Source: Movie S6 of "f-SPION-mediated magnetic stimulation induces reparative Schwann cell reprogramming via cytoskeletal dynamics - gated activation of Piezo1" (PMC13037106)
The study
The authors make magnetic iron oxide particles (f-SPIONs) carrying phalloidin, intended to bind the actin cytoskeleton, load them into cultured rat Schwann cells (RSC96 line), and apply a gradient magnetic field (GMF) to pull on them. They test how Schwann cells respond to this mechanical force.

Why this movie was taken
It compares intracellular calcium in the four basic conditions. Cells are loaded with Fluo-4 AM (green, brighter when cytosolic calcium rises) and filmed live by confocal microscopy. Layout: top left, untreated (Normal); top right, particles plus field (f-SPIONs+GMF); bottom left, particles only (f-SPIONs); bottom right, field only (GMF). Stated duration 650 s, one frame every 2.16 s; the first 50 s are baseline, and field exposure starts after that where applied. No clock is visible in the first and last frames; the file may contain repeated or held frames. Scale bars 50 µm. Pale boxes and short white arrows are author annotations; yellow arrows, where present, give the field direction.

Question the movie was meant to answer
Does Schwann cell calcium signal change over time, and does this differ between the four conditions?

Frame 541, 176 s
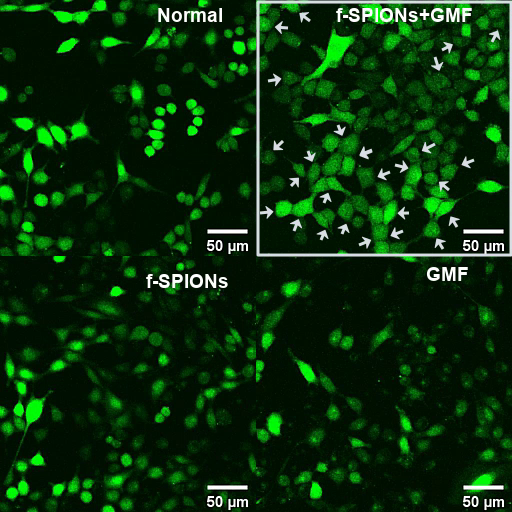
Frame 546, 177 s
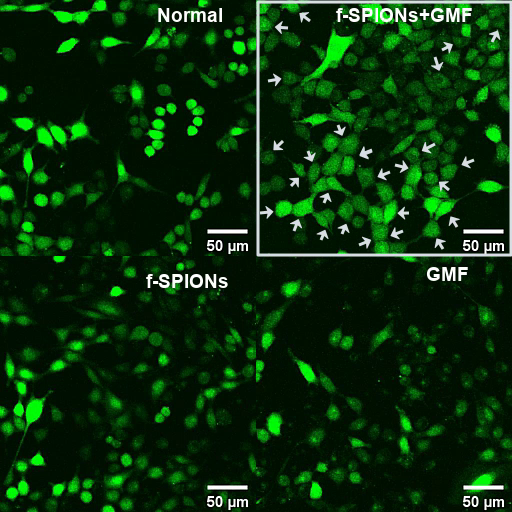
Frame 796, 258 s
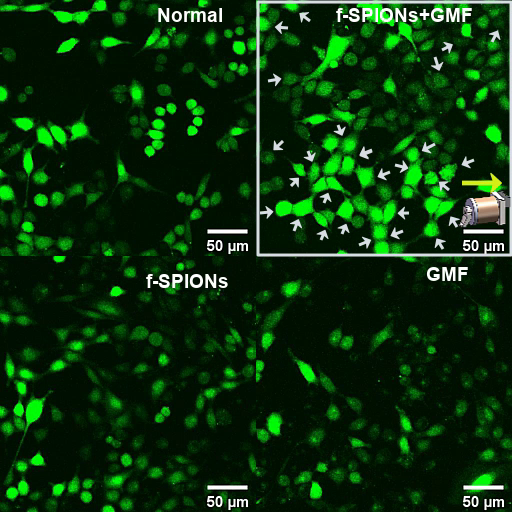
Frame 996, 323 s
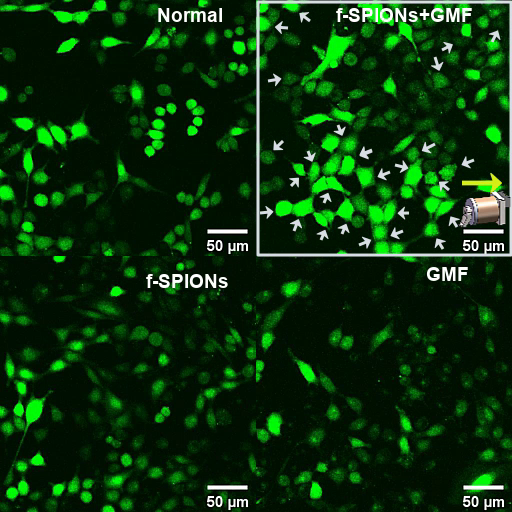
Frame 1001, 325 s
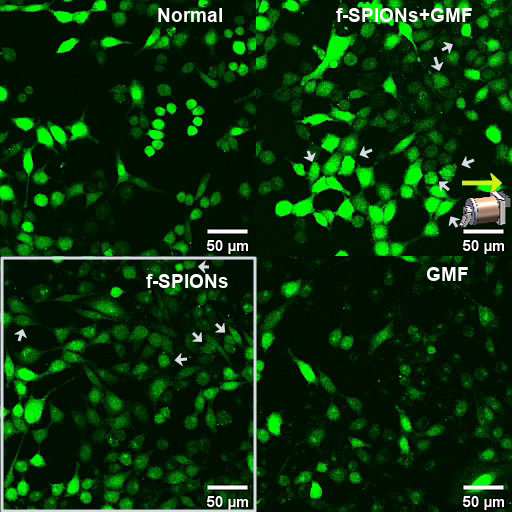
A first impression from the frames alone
Pulled cells that border gaps brighten, while the confluent sheet stays dim or fades. Seen: the lower cells, arranged in chains and rings around dark gaps, make up most of the strong and lasting Fluo-4 rises. My counts were about half of the lower cells against a quarter farther up. The boundary is sharp: a patch of faint, closely packed cells at the right of the cluster stays dim beside very bright responders. Strong responders also lie at the far left, so the pattern is not simply graded toward the drawn magnet. Inference: free edges, prestress in the chains or unequal particle uptake may set sensitivity to the pull more than position in the field does. The sharp boundary also suggests little calcium spread between neighbours. Lower cells started somewhat brighter, so dye loading or thickness could bias the pattern.

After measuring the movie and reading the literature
Calcium rise is regional, not set by gaps
In one magnet-plus-particle recording the lower part of the field brightens much more than the packed sheet above it, but whether a cell borders a gap does not reliably predict its response there, and in two further recordings of the same condition the link is absent or leans the other way.

First, what could not be tested: particle load per cell, prestress, a reversed magnet and a second look at the same field. One field supplies the claim and two others test it.

The regional half of the observation is real. In the particles-plus-field panel, half of 52 lower cells but 13% of 75 upper cells end more than 30% above baseline, and the difference survives brightness matching (1.49 against 1.03). The faint packed patch beside the cluster stays dim in 8 of 9 cells. The upper sheet is not fading specially: it holds signal better than the three controls in the movie.

The gap half is not established. In this field 17 of 54 cells with much free edge respond, against 10 of 38 with little. Free edge has no predictive value alone, and adding geometry to starting signal and position gains nothing. Some evidence does lean to the reader: after brightness matching the counts are 17/36 against 9/34, with a rank correlation of 0.18 whose interval is -0.05 to 0.37. In Movie S7 the relation is absent (39/51 against 9/12). In S8 it leans the other way (17/51 against 14/20), packed cells responding more. A planted 1.3-fold edge effect was detected in 79-96% of runs, so the method could usually have seen one.

What the responsive zone represents is untested. Starting signal plus position explains half of the rank variance in S6 but almost none in S7 and S8, so it describes this field and is no law. Fig. 8b1 shows particles in nearly all cells, with perhaps larger deposits in some lower ones, judged by eye; higher uptake at low density is reported in lung cells. A lesser imaging bias is likely too, because lower cells also keep more signal in three panels without a response. Focus change does not track response in S6 (rho 0.00).

The reader's inference of little spread between neighbours is unsupported. Adjacent responders start closer in time than chance in S6 and S8, on few pairs, yet untreated cells show comparable neighbour correlation, so neither spread nor its absence is shown.

The passages and figures read in the paper give pooled responses and no geometry. The nearest opened paper finds edge-cell responsiveness to interferon. I conclude that a gap rule is not supported; the striking layout is most likely a coincidence of one field, at 0.8.

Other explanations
1. Free edge or prestress sets sensitivity (reader). For: S6 lower-half look and the matched figures above. Against: S7 none, S8 reversed; inside the upper half matched rho -0.03 to 0.09 and only 13% of 23 exposed upper cells respond. Prestress itself was not measured. About 0.1 as a general rule.
2. Unequal particle load. Fig. 8b1 seems to be this field: by eye nearly all cells carry red, including the dim patch; deposits look somewhat larger in several lower cells. Unmeasurable from the thumbnail. Low-density cells took up about 50% more particles in A549. About 0.35 as a contributor, compatible with the best explanation.
3. Imaging position bias. For: lower cells also keep more signal in three no-response panels (CytoD 0.93 v 0.80 p=0.004; GsMTx4 0.76 v 0.67 p=7e-5; Anisomycin 0.68 v 0.46 p=0.017). Against: Normal, f-SPIONs and GMF show no significant difference and no such panel approaches 1.49 v 1.03. A partial contributor, about 0.15.
4. Focus drift. Half-max area ratio lower 0.82, upper 0.80; no relation to response in S6 (rho 0.00), though S7 shows +0.25 and responders shrink slightly less (0.88 v 0.81). Some cells jump stepwise to about 3x. About 0.07 as main cause.
5. Saturation/display scaling: pixels >245 rose from 1.9% to 5.5%. A bias; the brightest cells were excluded from matching.
6. Nearness to the magnet. Response falls toward the drawn magnet (rho with x -0.34). Fig. 1d shows the field varying over millimetres, so little change is expected across a field of about 0.3 mm (inference); this gradient is not informative about force.
7. 'Little spread between neighbours' (reader). Adjacent responders start closer in time than shuffled in S6 lower (32 v 69 s, p=0.03), S6 upper (58 v 156 s, p=0.015) and both halves of S8 (p=0.015, 0.011), on only 9-29 pairs each; not significant in S7. But Normal has neighbour correlation 0.22 against 0.17 in S6 f-SPIONs+GMF, so this does not demonstrate spread either.

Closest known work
Nearest opened: PMC10912784, edge cells of epithelial colonies respond more than embedded cells, but to interferon and through receptor polarity; what would be left as new is a calcium response to magnetic pull, and that is what fails to replicate here. PMC9313184 (opened): confluence alters TRPV4 calcium responses under hypoxia; its discussion cites stiffer confluent cells; whole-dish comparison. PMC12075422 (opened): about 50% more nanoparticle uptake per cell at low density; supports the dose rival. PMC4387530 (opened, passages): variable calcium responses among urothelial cells to ATP or wounding. PMC13037106 (source, opened): pooled response only. Searches gave no paper on edge-dependent calcium response to magnetic pulling of Schwann cells.

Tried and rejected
First segmentations (late-frame based) replaced by early-frame segmentation. Free edge at three thresholds and two ring widths, distance to large gaps (matched rho S6 -0.17, S7 +0.09, S8 +0.36; negative favours the reader), neighbour number and area were tried as predictors. Models predict well only in S6; start signal and x,y reach just 0.13 in S7 and 0.03 in S8, so they are not a general rule either. Pre-field rise: not significant in S6 lower cells (p=0.3), but present in S6 f-SPIONs without field and before the field in S7 and S8 f-SPIONs+GMF, so early rises there are not clean field effects. In S6, pre-field slope also correlates with final response (+0.42). Figure pixels could not be loaded for measurement.

